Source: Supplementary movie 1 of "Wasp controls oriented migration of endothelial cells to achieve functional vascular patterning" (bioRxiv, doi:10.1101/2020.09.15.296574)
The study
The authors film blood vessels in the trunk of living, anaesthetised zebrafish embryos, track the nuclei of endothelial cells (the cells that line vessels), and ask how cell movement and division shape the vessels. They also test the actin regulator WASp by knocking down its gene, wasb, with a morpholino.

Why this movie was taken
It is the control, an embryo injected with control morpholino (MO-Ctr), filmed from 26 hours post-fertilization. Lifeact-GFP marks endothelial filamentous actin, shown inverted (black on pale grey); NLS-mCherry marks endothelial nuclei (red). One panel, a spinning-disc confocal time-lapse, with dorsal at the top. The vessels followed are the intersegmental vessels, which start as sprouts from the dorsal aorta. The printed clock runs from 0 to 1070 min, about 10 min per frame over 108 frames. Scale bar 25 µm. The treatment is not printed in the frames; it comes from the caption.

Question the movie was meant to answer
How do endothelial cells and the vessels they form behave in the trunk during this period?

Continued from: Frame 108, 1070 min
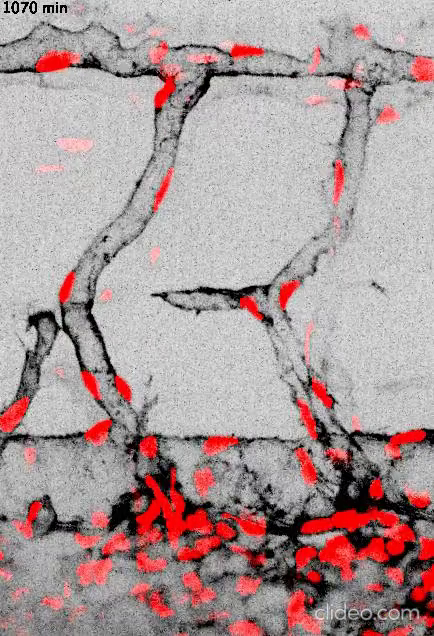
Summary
Endothelium in the zebrafish trunk builds segmental vessels by sending out actin-rich processes, moving cell bodies into them, fusing neighbours and opening lumens, while division supplies more cells. At 0 min the central sprouts had separate filopodial tips and few nuclei. The tips linked by about 20–30 min, and leading cells then climbed into the dorsal vessel. Divisions within the central vessels ran from 220 to about 530 min, and a further venous cell divided in the second vessel at 890–900 min. Paired actin edges, probably lumen walls, spread and widened.

The two central vessels then diverged. The first kept its five or so cells and became an even tube. A venous sprout reached the second by 170–180 min, and a venous cell entered at 310–320 min and divided at 510–530 min. The venous link stayed unstable: Lifeact faded along this vessel from about 730 min, most completely in its lower segment, which venous cells relined from 980 min. A side sprout from this vessel never connected, and venous cells under the first vessel did not visibly enter it.

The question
The movie answers partly. Endothelial cells climb, divide, reverse and move between vein, vessel and side sprout, and the vessels they form join dorsally, widen and acquire different cell sources. The 0 and 310 min frames show sprouts becoming a linked network, with a venous cell entering the second vessel. The 540 min frame shows that cell's daughters and wider paired edges. The 680 and 1070 min frames contrast the steady first vessel with the still remodelling second. Cell rearrangement and growth are clear; conversion to a vein is likely but not proven, since in other work venous links also form transiently on vessels that stay arterial [PMC6737902]. Flow, shared lumen and loss of the arterial root are not shown, and one control embryo cannot reveal what WASp does.

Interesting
First, paired edges narrowed around several divisions and reopened within about 10–30 min (340–360, 370–390, 510–540 min), but after the 290–320 min divisions the second vessel's lower half stayed dense until about 410 min, with an invading venous cell inside. Other work shows that unicellular tubes in these vessels collapse at mitosis and re-inflate, while multicellular tubes keep their lumen [PMC4610218]. I am moderately confident of the timing, less of the cause. Image a junction marker with injected fluorescent dextran, and ask whether the segments that close are unicellular.

Second, venous cells advanced, slipped back and swapped the lead before relining the second vessel. Entry may depend on competition, adhesion or flow; elsewhere, venous cells migrate against flow and displace arterial ones [PMC6294260]. The reversals are clear, their cause unknown. Photoconvert single venous cells and track junctions and blood flow. Slowing the heart would help, although published effects on artery–vein balance disagree [PMC6737902; PMC6294260].

Third, a side sprout grew from the second vessel toward the first from 590 min, stalled, lost a nucleus that had entered it, and became a blind pocket between about 970 and 1030 min. An aortic-roof sprout also stalled beside the first vessel and lost its tip nucleus by 1020 min as another entered its base. They may be abortive branches or, at the probable level of the horizontal myoseptum, lymphatic precursors. Their stalling is clear, their fate uncertain. Film longer with dextran and a Prox1 reporter, and alter Notch or semaphorin–plexin signalling.

